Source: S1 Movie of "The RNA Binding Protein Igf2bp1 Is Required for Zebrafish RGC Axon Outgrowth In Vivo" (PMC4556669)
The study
The authors use the retinotectal system of living zebrafish embryos to study the β-actin mRNA 3'UTR and Igf2bp1, which binds it, in developing RGC axons.

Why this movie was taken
It is part of a local translation assay. RGCs express Kaede from the isl2b promoter, without (left, Kaede-UTR, meaning −UTR) or with (right, Kaede+UTR) the β-actin 3'UTR. Kaede is made green; 405 nm light converts existing protein to red, so green seen later is unconverted Kaede. Each panel shows one axon in the optic tract of a live, anaesthetised 3-day embryo, as confocal maximum projections. Colour shows the green-to-red ratio, on an unnumbered bar from blue (bottom) to red (top). Frames are 10 min apart, 0 to 90 min after photoconversion, 10 per axon; the two panels may play one after the other (unsure). No scale bar.

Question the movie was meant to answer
Does the green-to-red ratio change along each axon after photoconversion, where, and does it differ between the two constructs?

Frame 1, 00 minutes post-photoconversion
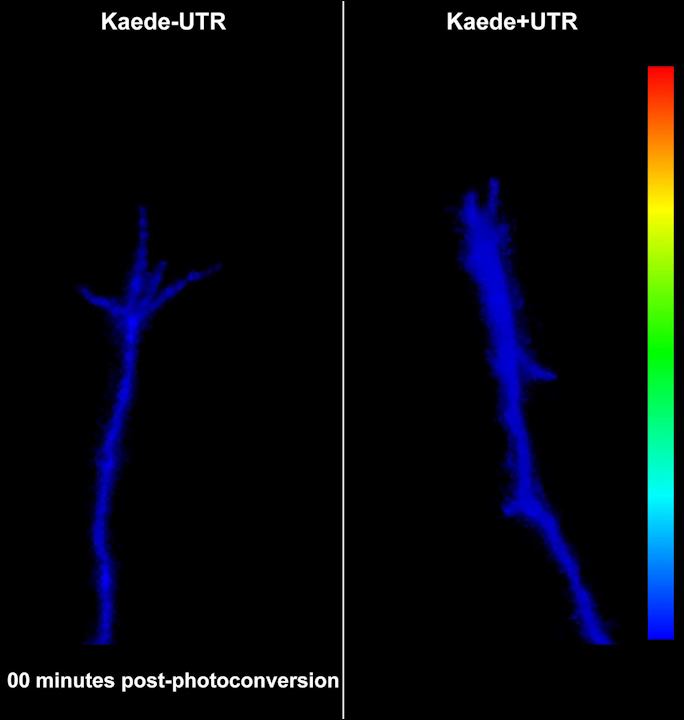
Each axon here belongs to a retinal ganglion cell whose body lies in the eye and whose tip is travelling through the optic tract toward the tectum. With its tip so far from the nucleus, such a neuron can supply distal protein by transport from the cell body or by translating mRNA on site. In other neurons, Igf2bp1 homologues bind the β-actin 3'UTR, carry the mRNA along the axon and restrain its translation until cues release it, supplying actin for growth cones and branches. Here the 3'UTR is attached to Kaede, so the reporter tests what that sequence does to protein supply. Violet light irreversibly cleaves Kaede near its chromophore, marking old protein; later unconverted Kaede must be newly made and matured, or have moved in from unconverted regions.

Both axons now sit at the bottom of the ratio scale from shaft to tip, so nearly all their existing Kaede is converted and they share a similar baseline, though small differences could be hidden at the scale's floor. The −UTR axon ends in several slender, splayed processes, probably growth cone filopodia or young branches. The +UTR axon has a thicker distal segment, two short tip protrusions and side processes on its shaft, possible sites of local supply.

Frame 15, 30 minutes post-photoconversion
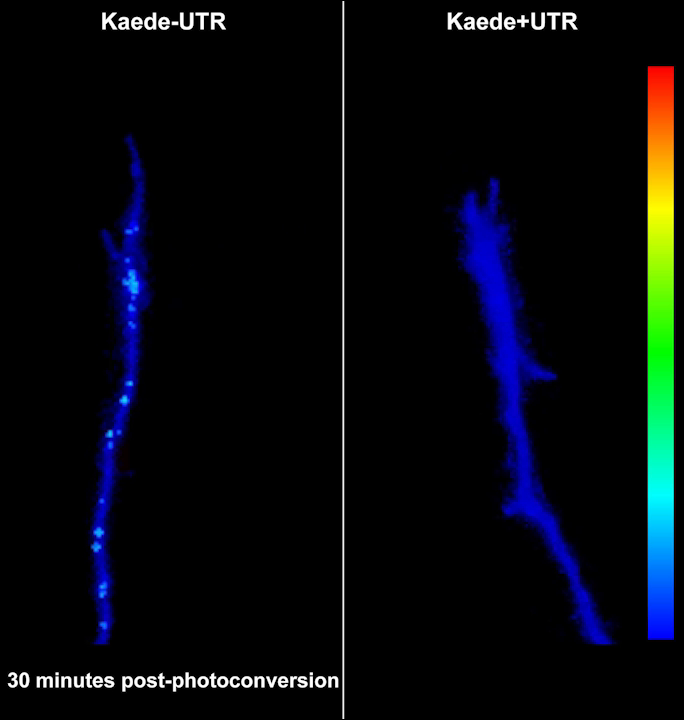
The −UTR axon is regaining a little unconverted Kaede while its growth cone explores and then streamlines. One process shot out far to the side by 10 minutes and was gone by 20, replaced by several short ones. By 30 minutes most had withdrawn, leaving a leading process farther along and one small side process. Such turnover favours filopodia over young branches, probably driven by actin assembly and retrograde flow.

The ratio stayed at its floor at 10 minutes, rose in a few puncta at 20, and by 30 had reached the lower quarter of the scale in spots along the shaft, clustered in the growth cone. Spots arose near the tip and farther back almost together, with no visible wave from the eye. Basal local translation without the UTR could explain this, but so could inflow, late-maturing Kaede or pixel noise in the ratio.

The +UTR axon is unchanged even in its finest processes, so that panel is probably held at time zero; no comparison is possible yet.

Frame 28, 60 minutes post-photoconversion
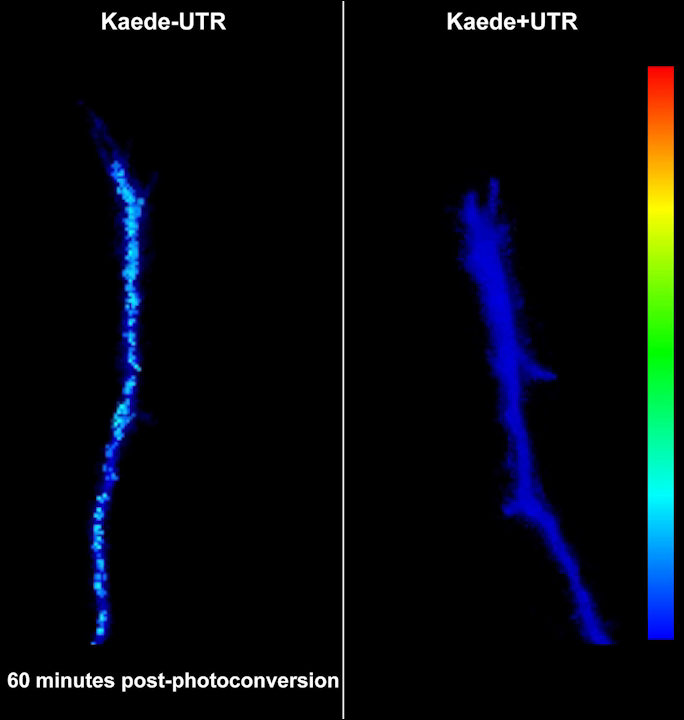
The −UTR axon keeps regaining unconverted Kaede, and the steady accumulation makes random pixel noise a poor sole explanation. Puncta occupy about a quarter of the axon's length at 30 minutes, half at 40 and nearly four-fifths at 50, a coverage that holds at 60 while the core grows denser toward the tip. Individual spots stay within the lowest quarter of the scale, so the gain is mostly in extent. The growth cone and the shaft just behind it are densest, but midshaft and the stretch nearest the eye have filled about equally, with no advancing front. This fits basal translation along the axon, but soluble Kaede could diffuse far enough in an hour to blur any front, and late maturation may add to it.

The growth cone meanwhile forked and put out side processes by 40 minutes, lost most by 50, then veered sideways behind fine new filopodia. The ratio-positive core followed it forward, suggesting consolidation into shaft. Spots also cluster beside a slender midshaft process, possibly chance. Filopodia stay at the floor, perhaps because they are too thin to measure.

The +UTR axon still appears held at time zero.

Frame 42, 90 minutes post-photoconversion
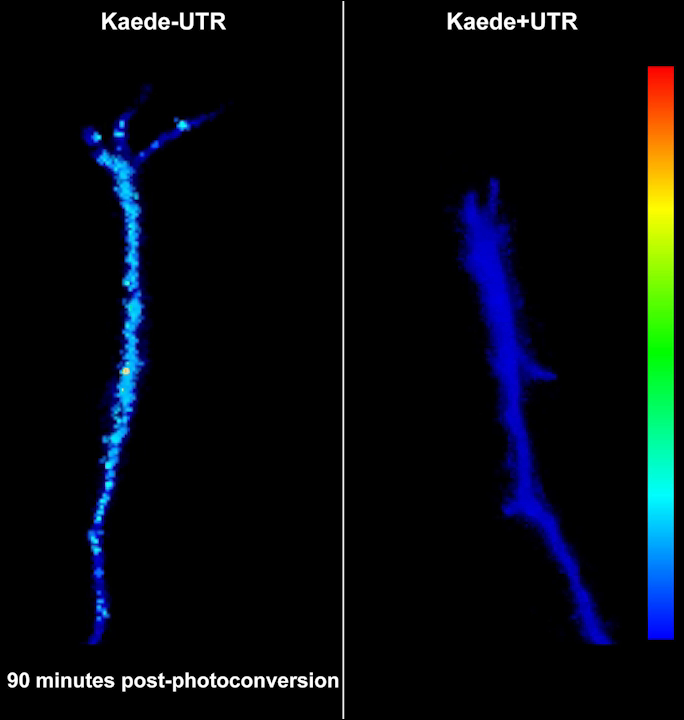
The −UTR axon ends its 90 minutes with unconverted Kaede filling its distal shaft and midshaft without gaps. The core widens but stays mostly within the lowest quarter of the scale, so supply is real but modest. A small midshaft spot reaches far higher at 70 minutes, beside the side process, and another does so at 90, somewhat nearer the tip. Each lasts a single frame, so noise may sharpen them. However, the authors' separate 90-minute measurement (S2 Movie) also shows its highest values in the midshaft, so this stretch may be a genuine region of supply. The stretch nearest the eye is now sparser than at 60 minutes, which argues against a simple front of transported protein, though diffusion is not excluded and the thicker distal axon may be easier to measure.

The growth cone has advanced little and splays into three processes. A fine filament seen at 70 minutes thickened by 80 and lengthened by 90, carrying ratio-positive spots that the filopodia lacked at 60; such persistence suggests a nascent branch or a second growth cone lobe. The midshaft side process has gone, so its cluster did not predict a stable branch.

The +UTR axon still appears held at time zero.

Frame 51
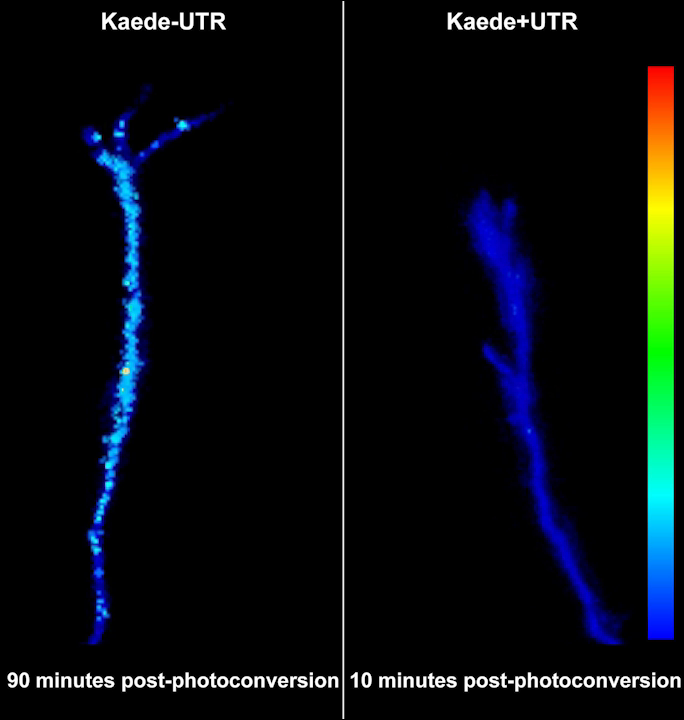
The +UTR axon now begins its own 90 minutes, its counter passing from 00 to 10 while the −UTR axon stays at its endpoint, which confirms that it had been held at time zero. By 10 minutes it shows a few faint puncta in the distal shaft and one farther toward the eye, on a background still at the scale's floor. The −UTR axon was uniformly at the floor at this age, so this may be an earlier onset of supply. However, so few weak spots could be noise, and Kaede made just before the violet light but not yet matured would also appear now; newly made protein would have had little time to mature.

The axon is also remodelling. Its midshaft process and the short stub nearer the eye are gone, a slender process has emerged on the opposite flank, and the tip protrusions are shorter and blunter. Such rapid replacement suggests actin-based filopodia rather than stable branches. The puncta do not mark the new process's base, so nothing yet ties local supply to its formation.

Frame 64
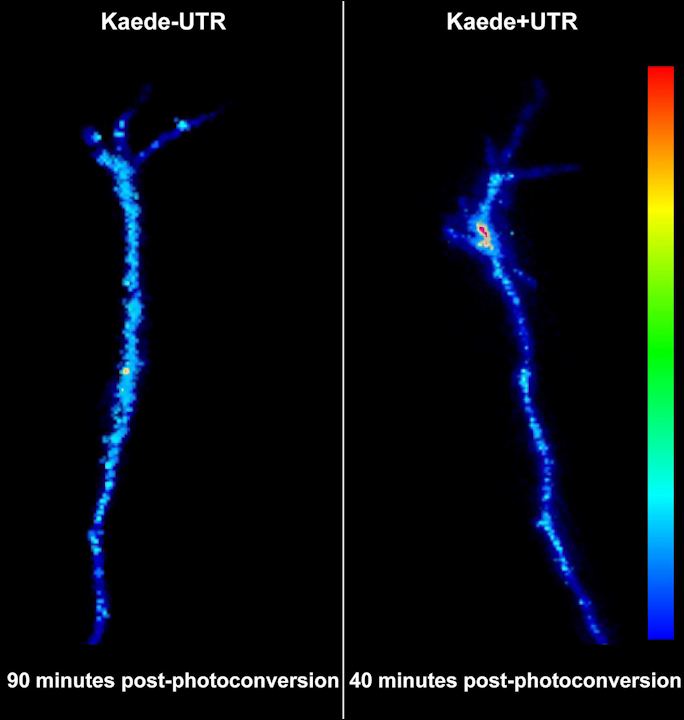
The +UTR axon is regaining unconverted Kaede sooner than the −UTR axon did, and most strongly in its growth cone. Puncta spread along the shaft by 20 minutes and cover about two-thirds of the axon by 30, low on the scale, an extent the −UTR axon reached between 40 and 50. The shaft then gains little to 40, so its lead is early and brief. The growth cone differs more: a cluster there at 20 minutes climbs to an intermediate level at 30 and to the top at 40, almost in place, so it is unlikely to be single-pixel noise. The shaft behind stays far lower, which fits local translation promoted by the 3'UTR better than a front from the eye. Still, soluble Kaede should spread within seconds, so the sharp peak implies restricted diffusion or a weak converted signal inflating the ratio.

The growth cone meanwhile extends a leading process by 20 minutes, draws it back and bristles with side processes by 30, then loses most, turns and extends again by 40. New processes flank the hotspot, but supply rose there before the turn; cause remains unproven. A short stub with its own puncta also appears at the shaft bend, near the stub present at time zero.

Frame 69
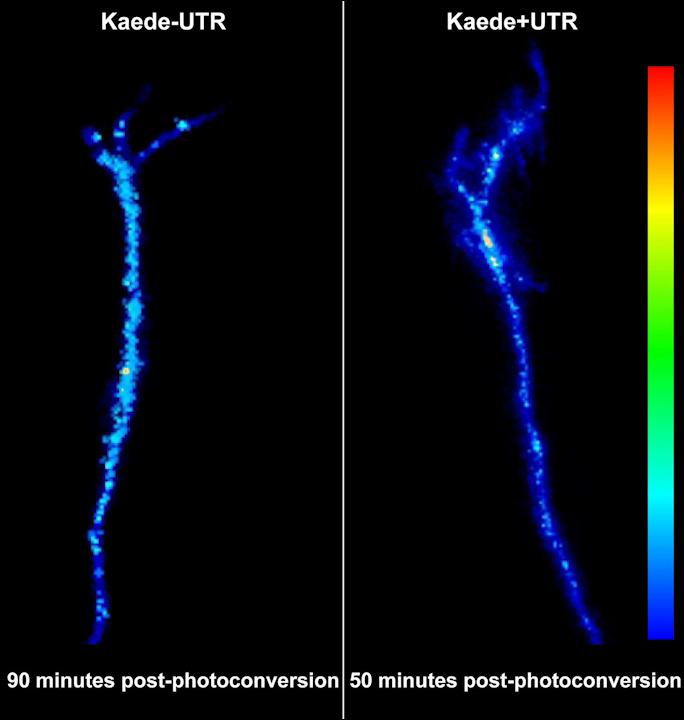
The +UTR growth cone is expanding into a forked, spread form, and unconverted Kaede now extends into both arms. Its leading process has advanced, the long sideways process has gone, and a second arm has grown from the opposite flank amid a faint fringe of fine processes, probably filopodia and thin lamellae. Puncta line both arms, brightest in the longer one, so supply accompanies the new growth, by local synthesis or by spread from behind.

The hotspot stays almost in place, now behind the fork, but falls from the top of the scale to an intermediate level and stretches into two spots along the axon. Kaede is too stable for ten minutes of degradation to be the likely cause. Mixing with converted-rich cytoplasm in the larger growth cone could lower it there, but the shaft loses about half its above-floor signal in the same interval. A drop shared by the whole axon more probably reflects how well the two Kaede signals were measured at this time, or a 40-minute peak inflated by weak converted signal, so neither value should be read as a synthesis rate. No front comes from the eye.

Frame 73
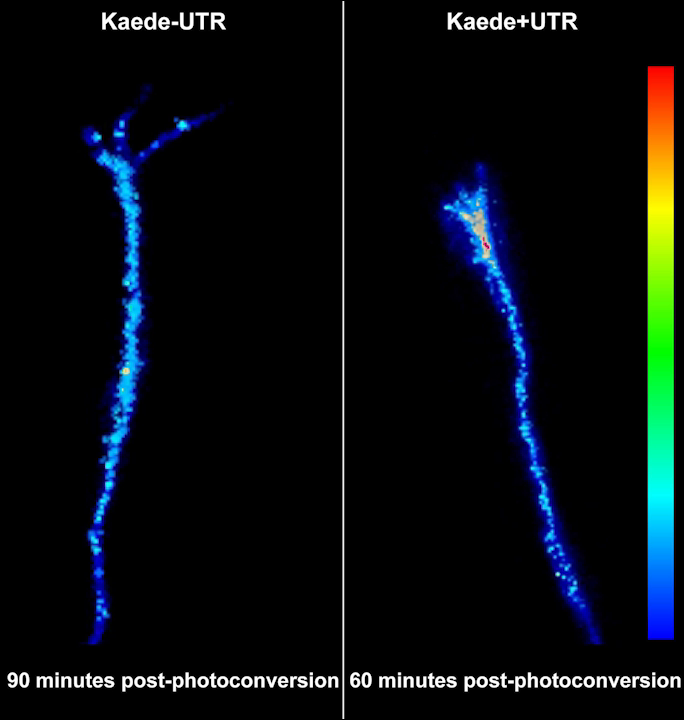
The +UTR growth cone has withdrawn both arms of its fork and most fine processes, shrinking to a compact wedge with one short tip and a small side projection. This probably reflects retraction, with actin disassembly and myosin pulling outweighing protrusion, though processes leaving the imaged volume would look similar. The arms were therefore exploratory, and their unconverted Kaede did not ensure their survival.

The ratio in the wedge has risen meanwhile: a broad zone sits at an intermediate level, with a small core at the top, in nearly the same place as the earlier hotspot. This recurrence makes random noise less likely and fits continued local supply at the growth cone base. Crowding alone should concentrate both Kaede forms equally and leave the ratio unchanged; weak converted signal could still inflate the core.

The shaft's puncta rise in the same interval and again form a near-continuous core low on the scale. Shaft and growth cone thus dipped and recovered together, so part of the wedge's rise is probably an axon-wide measurement fluctuation rather than a local burst. The stretch nearest the eye stays lowest, again showing no front.

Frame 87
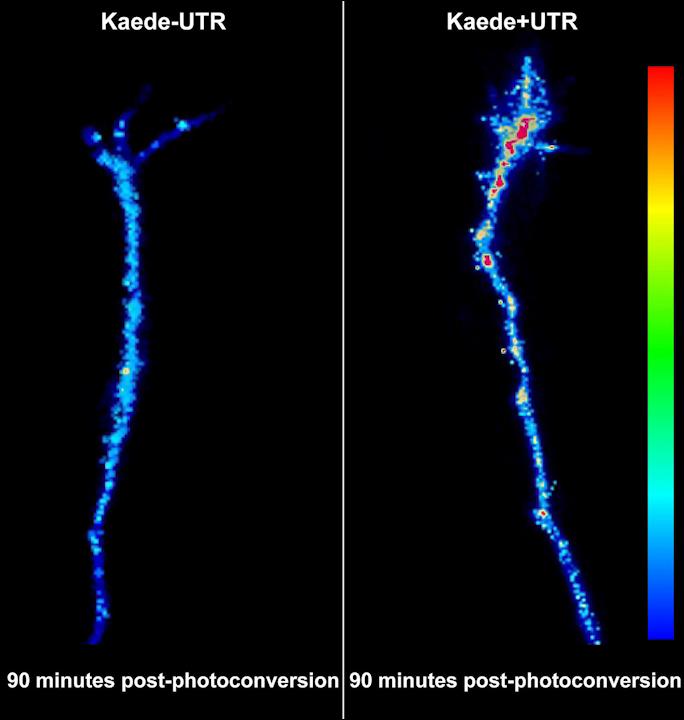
The +UTR axon is advancing by choosing between two branches, and unconverted Kaede peaks in the growth cone that wins. The compact wedge fans into many filopodia by 70 minutes and forks into two long arms by 80. By 90 one arm has gone, while the other has thickened into shaft and carries a new, fringed growth cone well ahead of the old fork. Microtubule invasion probably stabilised this arm, though microtubules are unlabelled.

The hotspot, at the top of the scale at 70, stretches toward the fork by 80, still with cores at the top. At 90 a remnant stays near the old fork, while larger peaks fill the new shaft and growth cone, fitting local synthesis that moves forward or carriage of recent product. The whole shaft also jumps in this one step, with a high spot beside a small side process at the shaft bend, while signal at the scale's floor is at its dimmest; weak converted signal could therefore be lifting the ratio everywhere.

At the same age, unconverted Kaede covered about as much of the −UTR shaft, but stayed low on the scale apart from one midshaft spot. The constructs thus differ in how high the ratio climbs, above all in the growth cone, more than in how far it extends. This supports UTR-enhanced distal supply, but with one axon each and no translation block visible, it is not proof.

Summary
Retinal ganglion cell growth cones work far from their nuclei, so they can use protein carried from the eye or translated on site. At 0 minutes both axons sit at the ratio floor, with nearly all existing Kaede converted.

The −UTR axon gains its first puncta at 20 minutes. They cover nearly four-fifths of its length by 50 and fill the distal shaft and midshaft by 90, mostly within the lowest quarter of the scale, with single higher midshaft spots at 70 and 90. Its growth cone repeatedly forks, withdraws processes and turns, ending with three.

The +UTR axon, shown afterward, has faint puncta at 10 minutes, covers about two-thirds of its length by 30 and has a growth cone hotspot at the top of the scale by 40. It forks at 50, withdraws both arms at 60, forks again by 80 and advances along one arm by 90, when the highest ratios lie in that arm and its growth cone. Actin turnover probably drives this remodelling. Enhanced local translation fits the rise, but inflow, maturation and ratio effects remain possible: the whole axon dips together at 50 and jumps together at 90, as measurement changes would make it do.

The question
The ratio rises in both axons, and higher with the 3'UTR. The −UTR axon gains along its growth cone and shaft from 20 to 90 minutes, staying low except for the midshaft spots; nearest the eye it thins by 90. The +UTR axon starts sooner, with a shaft lead of 10 to 20 minutes that later disappears: by 90 the two shafts are covered about equally. Its lasting difference is the height of the ratio, above all in the growth cone, where cores reach the top at 40 and from 60 to 90. Intermediate colours do not match the bar exactly, so levels there can be ranked but not read. No front advances from the eye in either.

The authors' 90-minute measurement of summed ratio (S2 Movie) agrees: sampled along each axon, the mean displayed value is about 0.05 with the UTR and 0.03 without. The +UTR growth cone end is highest, while the −UTR midshaft matches the +UTR shaft and its stretch nearest the eye reads zero.

The movie answers clearly for these two axons, but only partly for the constructs: one axon each, an unnumbered scale, and no translation block. Igf2bp1's role is untested here. In Xenopus, a Venus-β-actin reporter showed no new synthesis in retinal growth cones still in the optic tract, but strong synthesis in the tectum (PMC5563073), so synthesis in the tract should not be assumed.

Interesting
1. The +UTR hotspot stays near the growth cone base from 30 to 80 minutes while the tip remodels. Soluble Kaede should disperse; in Xenopus retinal axons free Venus recovers diffusely, and only Venus-β-actin forms hotspots (PMC5563073). This could mark a persistent translation site with restricted diffusion, or weak converted signal. Low to moderate confidence. Test: image mRNA and ribosomes, show both Kaede channels separately, and measure Kaede mobility by photobleaching.

2. Unconverted Kaede does not predict arm survival: both arms carry puncta at 50 minutes and are lost by 60, and both carry puncta at 80 but only one becomes shaft by 90. Product may follow consolidation rather than cause it. Low to moderate confidence. Test: label microtubules, image every minute, and block translation locally.

3. A short stub at the shaft bend is present at time zero, appears with puncta near the same bend at 40 minutes, and is there again at 90 beside a high spot. This could be a recurring protrusion site with local supply; in Xenopus retinal axons in the tectum, RNA granules dock at 84% of emerging protrusions (PMC5563073). Low confidence, since the site is absent in several frames between. Test: image longer, label actin and RNA, and compare process positions with chance.

